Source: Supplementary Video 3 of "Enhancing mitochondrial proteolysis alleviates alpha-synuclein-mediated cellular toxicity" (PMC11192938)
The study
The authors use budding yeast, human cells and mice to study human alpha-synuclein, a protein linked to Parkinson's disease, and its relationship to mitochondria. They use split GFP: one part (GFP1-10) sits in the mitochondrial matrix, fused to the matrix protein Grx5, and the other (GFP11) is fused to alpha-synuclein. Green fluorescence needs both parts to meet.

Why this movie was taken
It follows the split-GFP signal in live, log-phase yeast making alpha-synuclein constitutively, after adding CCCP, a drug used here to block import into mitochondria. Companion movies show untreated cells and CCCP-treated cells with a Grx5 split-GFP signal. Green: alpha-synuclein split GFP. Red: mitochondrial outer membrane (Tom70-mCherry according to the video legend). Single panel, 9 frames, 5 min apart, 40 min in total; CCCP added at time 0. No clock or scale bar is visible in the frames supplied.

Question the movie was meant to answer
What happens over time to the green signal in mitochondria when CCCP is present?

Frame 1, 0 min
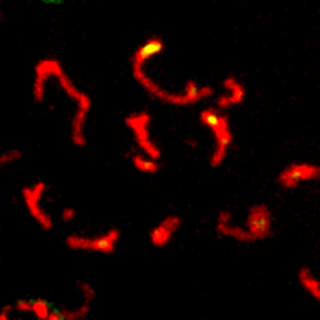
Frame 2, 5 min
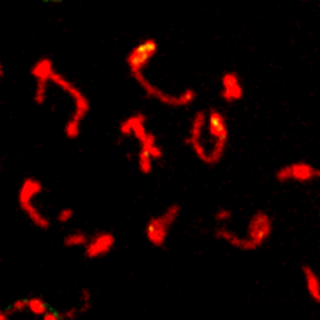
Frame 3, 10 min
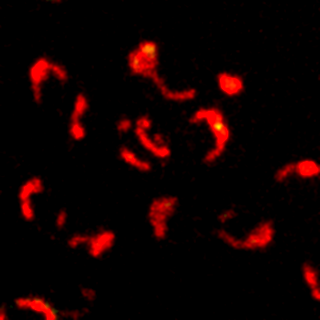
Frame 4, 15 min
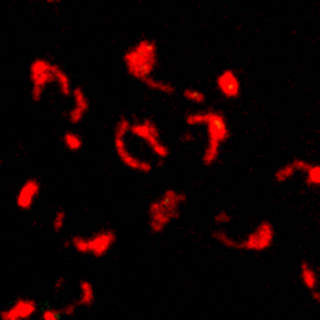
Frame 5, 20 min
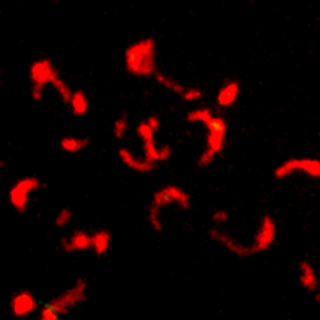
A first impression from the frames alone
Matrix alpha-synuclein complexes vanish in an early fast phase and a slow, uneven tail while Tom70 remains. Seen: most of the concentrated split GFP is gone by 15 min, a small residue lasts mainly in the crescent, and essentially nothing is left at 40 min, while Tom70 stays strong in the same mitochondria. Known: reassembled split GFP is nearly irreversible, so blocking import alone should leave existing complexes glowing. Inference: matrix alpha-synuclein is actively removed within minutes and the steady signal depends on continued import. The companion movies (alpha-synuclein foci last without CCCP; Grx5 split GFP mostly persists with it) make general dimming unlikely. Proteolysis is not shown directly, and focus probably exaggerates the 15 min drop.

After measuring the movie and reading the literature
Mitochondrial synuclein glow fades within minutes of CCCP
In one movie of yeast given a drug that stops protein import, all 10 green spots marking alpha-synuclein inside mitochondria fade from view within 40 minutes while the red mitochondrial label stays, which the authors already measured and reported; the cause is inferred, and two separate stages are not shown.

What cannot be tested comes first. This file cannot show that alpha-synuclein is degraded: there is no blot, matched pH control or protease mutant under CCCP, and faint green was cut to black before export (82% of mitochondrial pixels at the start). There is also only one alpha-synuclein movie with CCCP.

What is seen is a clear loss of visible green. In this field 10 of 10 mitochondrial spots are undetected at 40 min, against 2 of 8 without CCCP. Faint spots flicker in the control too, so the fair comparison is bright spots: 4 of 4 lost with CCCP, 0 of 5 without. Total green falls to 0.54 at 5 min, 0.36 at 10, 0.09 at 15 and 0.001 at 40, while red stays at 0.96-1.08.

The proposed fast phase and slow tail do not survive. One exponential, half-life near 5.8 min, does as well as two at five display floors. The tail is mainly one spot. A non-mitochondrial green ring dips to 0.15 and then recovers to 1.14, and the crescent spot brightens again after 15 min, so focus or movement probably shaped the middle frames. The ring and the untreated movie argue against bleaching for the final loss.

Continuous import balanced by rapid removal is the best explanation, at about 65%. Steady-state effects of Cym1 and Prd1, and not Pim1, fit it. The Grx5 control mostly holds, at 0.93 green per red in the movie and about 0.86 in the pooled plot. It is nevertheless saturated, built with a different GFP1-10 partner, and uneven: one quadrant falls to 0.49 and another rises to 1.31. Acidification is therefore not excluded. Nor is dispersal of clusters below the display floor; the tip patch spreads as its mitochondrion swells.

The paper already contains the result. It cites this movie, gives a half-life of 6.9 min, contrasts Grx5 and concludes rapid degradation. Fig. 4a shows this field and Fig. 4b the decline, ending near 0.19. My eye-read points from Fig. 4b do fit two rates better than one with a plateau, so early-fast kinetics may exist in pooled data, but there the shape is already plotted. The paper's measure is median z-summed signal per cell and cannot be rebuilt from this file, where the median is zero.

Left over are spot counts, a caveat about frames, and one long-lived spot. This is a sound but published result, so I score it low.

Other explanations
1. Matrix acidification by CCCP dimming GFP: about 15% as main cause. For: GFP can be pH sensitive and uncoupling removes the pH gradient (established knowledge); one Grx5 quadrant falls to 0.49 G/R and its ring-shaped mitochondrion loses 50% green with 39% red. Against: whole-field Grx5 0.93 per red, pooled 0.86. Saturation (14-17% of red-mask pixels at maximum) could hide dimming.
2. Clusters dispersing below the display floor: about 15% as main cause, likely a contributor. For: tip patch spreads from 263 to 307 px in 5 min while its mitochondrion swells. Against: lowering the floor from 40 to 1 changes the half-life only from 5.1 to 6.0 min, but signal already clipped from the file cannot be recovered; pooled z-summed data also fall.
3. Focus or z movement: about 3% for the net loss, likely for the 15 min trough. The ring and crescent dip and recover.
4. Bleaching: about 2%. Untreated bright spots persist 5 of 5 at the same interval; the ring returns to 1.14. Equal exposure is not documented.
5. Control mismatch: the alpha-synuclein strain has Grx5-GFP1-10; the Grx5-GFP11 strain has MTS-mCherry-GFP1-10. The control does not match partner or, probably, red compartment. A weakness, not a full alternative.

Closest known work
Nearest: PMC11192938 (source, opened): same movie, result, half-life and inference. Left over: spot-level counts and the frame-quality caveat, not new biology.
PMC11189628 (opened at keyword passages): same split-GFP approach for misfolded proteins in yeast mitochondria; about Snf1 control of import; no alpha-synuclein CCCP decay in the passages returned.
PMC6851186 (opened at keyword passages): split-GFP alpha-synuclein in human cells, found at outer membrane and intermembrane space, not matrix; no decay after uncoupling in those passages.
PMC3310042, PMC6086885 (opened at keyword passages): pH-sensitive GFPs in yeast; relevant to the quenching rival, no split-GFP CCCP test seen.
PMC12687454, PMC8983764 (openings only): Pim1 degrading import-motor parts; human presequence protease degrading amyloid beta.
PMC5793917 (tried from memory as the earlier import paper): unavailable, a check.

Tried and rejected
Biexponential and plateau fits to the movie: no useful gain. The spot tracker fails on Grx5: it loses 17 of 34 objects at 40 min although total green stays at 0.76, because filled, fragmenting mitochondria merge and split; so spot counts are used only for alpha-synuclein and Grx5 is judged on field and quadrant ratios. First Grx5 boxes used display coordinates and were discarded; redone as fixed, untracked boxes. Unsaturated Grx5 pixels: clipped near zero, so uninformative. Median green in the red mask, the nearest copy of the paper's measure: 0 at the first and last frame, so Fig. 4b cannot be reproduced from this file. Red edge sharpness: nearly flat, gives no support for gross defocus.

